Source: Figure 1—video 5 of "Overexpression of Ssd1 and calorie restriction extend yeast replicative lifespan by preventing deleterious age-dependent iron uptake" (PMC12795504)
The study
The authors hold single budding yeast (Saccharomyces cerevisiae) mother cells in microfluidic traps and image them as they divide and age. They test how the mRNA-binding protein Ssd1, when overexpressed, and calorie restriction affect the number of divisions before death.

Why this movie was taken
It is part of the description of where Ssd1 is in aging cells and what physical properties it shows there. One aging cell is shown, of the strain PGPD1-SSD1-GFP, in which Ssd1 fused to GFP is overexpressed from the strong GPD1 promoter. It is a single greyscale fluorescence panel; brightness reports Ssd1-GFP. There is no second marker or brightfield view. Lifespan fluorescence imaging in the paper used a 60x oil objective and one image every 20 min, but the interval for this movie is not stated and may differ. The cell's age, the total duration and the scale are not given. Many frames of the file are repeats.

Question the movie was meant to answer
How is Ssd1-GFP distributed in an aging cell, and does that distribution change over time?

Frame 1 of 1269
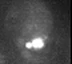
The system is a single yeast mother cell, held in a trap while it ages by budding off daughters. Ssd1 binds mRNAs, many encoding cell-wall proteins, and restrains their translation; in growing yeast the kinase Cbk1 is known to phosphorylate Ssd1 and relieve this repression. Ssd1 has a long disordered N-terminal region, and under stress it can join RNA-protein granules. Here the GPD1 promoter drives it to high levels, so the movie asks whether the excess stays dispersed or gathers into condensates, and whether those persist, fuse or dissolve with age.

In this cell, much of the Ssd1-GFP is already concentrated: a small round body touches a larger, lobed one toward one end of a faintly outlined cell, while the surrounding cytoplasm carries only a weak, diffuse signal. The lobes suggest that the larger body is several condensates pressed together or partly merged. Rounded outlines would suit liquid-like droplets, but a cluster of solid aggregates could look the same at this resolution, and only their later behaviour can separate these. The bodies are saturated, so their internal structure and the true share of Ssd1 they hold cannot be read. Without a cell-outline or organelle marker, neither budding state nor what the condensates sit against is clear.

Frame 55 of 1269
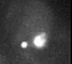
The two Ssd1-GFP condensates part rather than fuse. The small one stays compact and round as a narrow gap opens beside the larger body, then widens quickly at the end of the interval, so the earlier "touching" may have been only close apposition blurred together. Freely flowing droplets in real contact would usually coalesce; these may be too viscous or gel-like, have surfaces that resist merging, or simply have lain at different depths. Cytoplasmic flow or a moving organelle probably carried them apart.

The larger condensate rearranges too: its lobes give way to a rounder core with a dimmer, uneven extension on the side away from the small body, where a faint speck sat before. It could be deforming or taking in less dense Ssd1 material, but a rigid cluster turning partly out of focus would look similar. The diffuse signal fades slightly, which bleaching or a focus change could explain as well as further recruitment of Ssd1.

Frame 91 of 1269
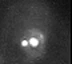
The larger Ssd1-GFP assembly loosens and then separates into a compact condensate and much dimmer material. Its side extension first thins to a faint speck. Late in the interval the whole body turns broad and patchy, and by the next distinct image a smaller, sharp, nearly round condensate sits inside a wide, weak halo. Part of the assembly may have dissolved or spread into the cytoplasm. I think it more likely that several condensates overlapped in depth and one moved out of focus, since a defocused bright body can give such a halo. The small condensate stays sharp, so a simple shift of the whole focal plane is a weaker explanation.

The two compact condensates have drawn close again, yet a thin dark gap remains. Their earlier parting was therefore reversible, consistent with mobile bodies carried about in the cytoplasm. Without proven contact, this lack of fusion does not show that they are solid.

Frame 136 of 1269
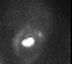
The two Ssd1-GFP condensates now come into apparent contact and behave as if they are coalescing. A thin neck first bridges the gap, and the neck quickly thickens. The pair then shortens into a bean shape with a notch on one side, and by the end it is a stubby oval with only a shoulder left; its length-to-width ratio falls from about 2.6 to 1.7. Surface tension acting on a viscous fluid would produce this sequence, so Ssd1 and its bound partners are probably still mobile enough to rearrange inside these bodies. This weakens my earlier suggestion that their surfaces resist merging.

The evidence is not yet decisive. Two solid bodies sliding over each other in depth would also shorten the outline, and saturation hides any boundary between them. Lasting rounding without another separation would favour fusion.

A faint speck nearby stays separate. The weak halo spreads a little wider around the pair, but from first contact on its total light stays nearly constant relative to the fading field. That is what a further condensate drifting away from the focal plane would give, so the halo is probably not mainly dispersed Ssd1 waiting to be recruited.

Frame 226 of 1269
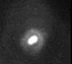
The joined Ssd1-GFP condensates stay together but do not relax into a sphere. Their notch briefly deepens again, then the pair settles into a blunt oval that still has a shoulder and turns slightly within the cell, its length still about 1.6 times its width. Lasting attachment fits partial fusion, but the stalled rounding suggests very viscous or gel-like material, or two bodies stuck together. My earlier inference of ready internal rearrangement was too strong. The saturated outline also shrinks by roughly a quarter. The diffuse cytoplasmic signal falls by a similar fraction, so bleaching is a simpler explanation than compaction or loss of Ssd1 from the pair.

The surrounding weak signal changes more: it draws in from a broad, faint zone to a tighter, brighter halo around the condensate. Its total light stays almost constant relative to the fading field while it contracts. Ssd1 newly gathering from the cytoplasm should have added light, so I favour another condensate moving toward the focal plane, since its blur would contract and brighten in just this way. The faint speck fades from view midway, whether by dissolving, leaving focus or joining the halo.

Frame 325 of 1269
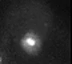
The joined Ssd1-GFP condensates turn as one unit through about 70 degrees, mostly in the first half of the interval, and then hold their new orientation. Motion in the cytoplasm probably turns them, and turning together means they are attached or closely held. They look almost round late on, but a shoulder and notch then return. Fully merged liquid droplets should not regain two lobes, so this supports incomplete fusion or two adhering gel-like bodies; the round phase may just be the pair seen more end-on.

The bright core shrinks somewhat while the halo tightens a little further and stays around it. The halo's light does not rise relative to the fading field, so the core is not visibly feeding it; another condensate nearing focus still explains the contracting halo better. Bleaching of a saturated body, or a drift in depth, could make the core look smaller.

A faint speck appears near the end, apart from the assembly: a small Ssd1 body newly formed or returning to focus. Signal rising at the field's edge may belong to a neighbouring cell.

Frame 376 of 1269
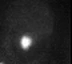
The Ssd1-GFP assembly changes little for most of this interval, then is abruptly replaced between neighbouring images near the end. Until then the two-lobed core keeps its shape and roughly its orientation inside a steady halo, as expected of a stable, stuck-together pair. The halo then vanishes and a larger, saturated, blunt body with softer edges appears, displaced to one side and tapering at one end.

The core could have absorbed surrounding Ssd1, but I favour a change in depth: the condensate that cast the halo came nearer focus, and the old pair now overlaps it or lies out of focus. The cell's outline sharpens on one side but stays in place, so the cell has not slid sideways; the focal plane or the bodies inside the cell moved in depth. The new shape is therefore not evidence of fusion.

The faint speck comes and goes, making drift through focus likelier than the new formation I suggested. The edge body sharpens into a compact round condensate, probably in a neighbouring cell, then fades as the assembly switches.

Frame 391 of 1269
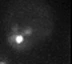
The Ssd1-GFP assembly returns to a compact condensate surrounded by weaker material. The large blunt body holds briefly, then gives way to a smaller, nearly round one with a slight shoulder. This shrinks a little more and shifts sideways as a halo and separate dim patches appear around it, the clearest on the side facing the cell's middle.

The condensate could have shed Ssd1 that is now dispersing. However, the halo vanished and has now returned around a similar compact core, which fits several condensates turning over or moving through the focal plane better than one absorbing and then releasing protein. The patches are soft-edged and uneven, as out-of-focus bodies would be, so the halo probably comes from several condensates, not the single one I proposed. I cannot tell whether the present core is the old two-lobed pair seen end-on or a different body, so its rounder outline is not evidence of completed fusion.

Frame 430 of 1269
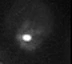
The Ssd1-GFP condensate stays a single compact body, moving toward the cell's middle and changing from nearly round to a smooth oval. Its edge first softens and a short tail points into the weak material on the outer side. It then sharpens and looks larger, first lumpy and finally even in outline. A viscous droplet taking in a small neighbour could smooth this way, but so could the two-lobed pair coming back into focus and turning broadside, so fusion is still unproven.

The surrounding signal strengthens while the core is soft and weakens as it sharpens. Ssd1 could be passing out and back, though a focal shift more simply explains both changes.

The patch facing the cell's middle stretches into a faint strand and fades without ever resolving into a compact body. This weakens my view that the halo is mainly out-of-focus condensates; some may be dispersed Ssd1 in cytoplasm squeezed between organelles, perhaps the vacuole.

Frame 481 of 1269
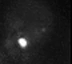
The Ssd1-GFP condensate persists as one compact body that keeps turning. It moves toward the cell's middle, then back outward, while its oval swings to several orientations, passes through a smaller, rounder view, and then lengthens again. A body that had fully relaxed as a liquid should not regain its elongation, so the smooth oval in my last note was probably one view of a body that is still two-lobed, not a droplet that had finished fusing. At the end it looks larger, from a new viewing angle, blur or added Ssd1.

The weak signal holds as a broad crescent, strongest on the condensate's outer side, even as the core turns. Late in the interval it spreads into a wider, fainter ring, and its total light hardly changes as it spreads. Light conserved in this way fits another condensate moving away from the focal plane better than dispersed Ssd1 held in a pocket of cytoplasm, although the uneven early shape leaves room for some of both. A separate faint speck sharpens as the ring fades, which also points to a shift in depth. Nothing here shows that Ssd1 was recruited or released.

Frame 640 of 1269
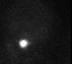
Ssd1-GFP stays gathered in one compact condensate in focus near the cell's margin, wandering a little but neither splitting nor dissolving nor gaining a bright partner. It lasts through all the images of this interval, yet the time between images is unknown, so this does not show a long-lived store. In the lifespan movie of the same strain, bright condensates typically appear for one to three successive images and are then gone. The present cell shows no bud growing and leaving and hardly changes its outline, so its images were probably taken much faster, and this may be a single such episode seen in detail.

The body first looks broad and soft-edged, then becomes a clear oval lying in a new direction, and ends smaller and almost round. It could be slowly relaxing or compacting, but the earlier two-lobed pair also looked round before its notch returned, so an end-on view is just as likely.

The separate speck blurs into a dim patch that comes and goes and then fades, by drifting out of focus or dispersing. The broad crescent does not return at its former strength; only a faint arc appears briefly on the outer side, possibly a bud, a neighbouring cell or defocused light.

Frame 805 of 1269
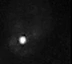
The excess Ssd1-GFP stays in a single condensate in focus that keeps near the cell's margin, neither splitting nor dissolving. Early on its peak dims below saturation, its edge softens and two unequal lobes show, the weaker one facing the cell's middle; it then sharpens and rounds up again over the next few images. Its summed signal stays within about 5 per cent while the peak is low, so the body went out of focus and back rather than releasing Ssd1 or absorbing a small neighbour.

The two lobes in the defocused view suggest that the body may still have two parts, perhaps at slightly different depths. In focus it then alternates between slightly oval and round without a clear waist, so slow relaxation of the old pair remains possible but is not shown. It ends somewhat smaller as the cytoplasm also fades, which bleaching can explain. The dark rim beside it is probably image processing, not a zone depleted of Ssd1.

At the end, a faint rounded area appears on the outer side, with the condensate at its border. It could be a bud or neighbouring cell carrying only diffuse Ssd1, but without an outline marker this is a guess.

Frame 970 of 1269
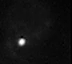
The excess Ssd1-GFP remains in one condensate that passes out of focus and back rather than dissolving and re-forming. It first turns as a tilted oval, then grows a soft skirt and becomes a broad, dim, no longer saturated patch for several distinct images before it is compact again close to the same place. While it is dim its width grows by about a quarter, yet its summed signal stays nearly constant and the cytoplasm across the cell does not brighten, as released Ssd1 should make it do. A separate speck across the cell sharpens as the condensate returns, so the focal plane or the cell probably shifted in depth.

The condensate ends compact and slightly oval, with no waist. This fits viscous or solid material equally well, and one view near the resolution limit cannot show that it has relaxed.

The faint rounded area on the outer side brightens at first, is lost while the condensate is out of focus, and partly returns afterwards without gaining a condensate of its own. Its visibility follows focus, so there is no sign that a daughter grew or left; it may be a neighbouring cell or a part of this one lying near the same plane.

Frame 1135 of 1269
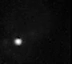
The excess Ssd1-GFP stays in a single compact condensate that neither splits nor dissolves. Early in the interval it shifts outward by roughly 7 per cent of the cell's width and then holds its new place. The cell's own outline moves by no more than about a quarter of that distance, so most of the shift is the condensate moving within the cytoplasm, not the cell settling in its trap.

The condensate's tilted oval softens, reorients and then becomes nearly round, with only brief, blurred tails. No waist returns, which would suit slow relaxation into one body, but a viscous droplet and a rounded solid viewed near the resolution limit would look alike.

Its saturated centre shrinks to a small bright peak with graded edges. The summed signal of the body falls by about an eighth and the diffuse cytoplasmic signal by a similar fraction, so bleaching explains the change better than release of Ssd1 into the cytoplasm; lower synthesis or degradation could add to it. Faint specks across the cell come and go without growing, so no second lasting condensate is established.

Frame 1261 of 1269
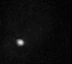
The cell keeps its excess Ssd1-GFP in one condensate to the end of the movie, and this neither splits nor gains a lasting partner. The body edges back toward the cell's middle in the second half of the interval while the cell's outline stays almost still, so cytoplasmic motion probably carries it.

The condensate's peak drops just below saturation in that half and then stays a little lower, with small fluctuations, while its width does not grow. Its summed signal falls by roughly 10 to 20 per cent over the interval, and the cytoplasm fades too. Defocus should broaden the body, so bleaching is the simplest explanation; net loss of Ssd1, lower synthesis or degradation could contribute. The faint patch deeper in the cell does not brighten, so released Ssd1 is not seen there.

The outline goes from round to blunt-sided to a tilted oval, without a waist. The end state is therefore not a settled sphere, so the evidence for complete liquid-like relaxation stays weak. Overall, Ssd1 has gone from several bodies in view to one compact condensate in focus, though fusion and movement out of focus cannot be fully separated, and the real duration is unknown.

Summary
Ssd1 binds mRNAs, many encoding cell-wall proteins, and restrains their translation. Here the GPD1 promoter drives excess Ssd1-GFP in one aging mother cell, and much of it is condensed from the start. At frame 1, a small body lies beside a larger lobed one, with weak diffuse signal around them. The bodies part by frame 55, approach again by 91, then join through a thickening neck by 136. Rounding stalls by frame 226 at a length about 1.6 times the width, and the pair turns as one unit through about 70 degrees by 325, with its notch returning, as viscous, gel-like or adhering bodies would. A halo around the pair contracts and later widens with nearly constant total light, so it is mostly another condensate moving through focus. Between frames 361 and 391 the bodies in focus swap abruptly, and their identity is not secure across this stretch. From about frame 481 to 1261, one compact condensate stays in focus. It dims briefly near 676 to 685 and 865 to 886 with its summed signal preserved, so these are focus changes. Condensate, cytoplasm and the field outside all fade throughout. Elapsed time and cell age are unknown.

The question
Partly. Ssd1-GFP is distributed unevenly throughout: bright condensates sit in weakly labelled cytoplasm (frames 1, 226, 391, 805, 1261). The number of bodies in focus falls from several to one. Joining is best supported between frames 91 and 136, but complete fusion is not shown, because the notch returns by 325. The diffuse signal falls together with the field outside the cell, so recruitment into the condensate cannot be inferred. Depth shifts and saturation prevent counting all the bodies or measuring Ssd1's partition. The cell shows no bud cycle and hardly changes its outline across about 169 distinct images, so the interval is probably far shorter than the 20 min of the lifespan imaging. The movie then shows how condensates behave within one episode, not a change caused by age. The paper's lifespan movies place it: the same overexpressing strain (video 4) is mostly diffuse, with bright condensates typically appearing for one to three successive images, and native Ssd1-GFP (video 2) shows none as bright relative to its cytoplasm. Each is a single cell.

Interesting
1. The joined condensates stall short of a sphere and turn together (frames 136 to 325). Ssd1 may form a very viscous or hardening material, or two bodies may merely adhere. Confidence is moderate that they are attached, low for material state. Photobleaching half a condensate and fast unsaturated z-stacks would test this.

2. The condensate persists through this whole movie, yet in the lifespan movie of the same strain bright condensates come and go. Overexpressed Ssd1 may therefore condense in repeated reversible episodes, perhaps when Cbk1 phosphorylation is low; in other work, moderate Ssd1 overexpression placed it in P-bodies without stress (PMC6097839). Confidence is moderate that condensates are transient in that strain, low for the cause. Imaging one cell every few seconds through a whole division, with a bud-neck marker, a P-body marker and an inhibitable Cbk1, would test it.

3. The condensate's summed signal falls gradually through the late movie, in step with the cytoplasm; the peak shows it only after about frame 1200 because it was saturated before. Bleaching is the simplest reading; reduced synthesis or degradation could contribute. Confidence is high that signal falls, moderate for bleaching. Varying the exposure interval, then adding a constitutive reference fluorophore and blocking the proteasome or autophagy, would separate these.

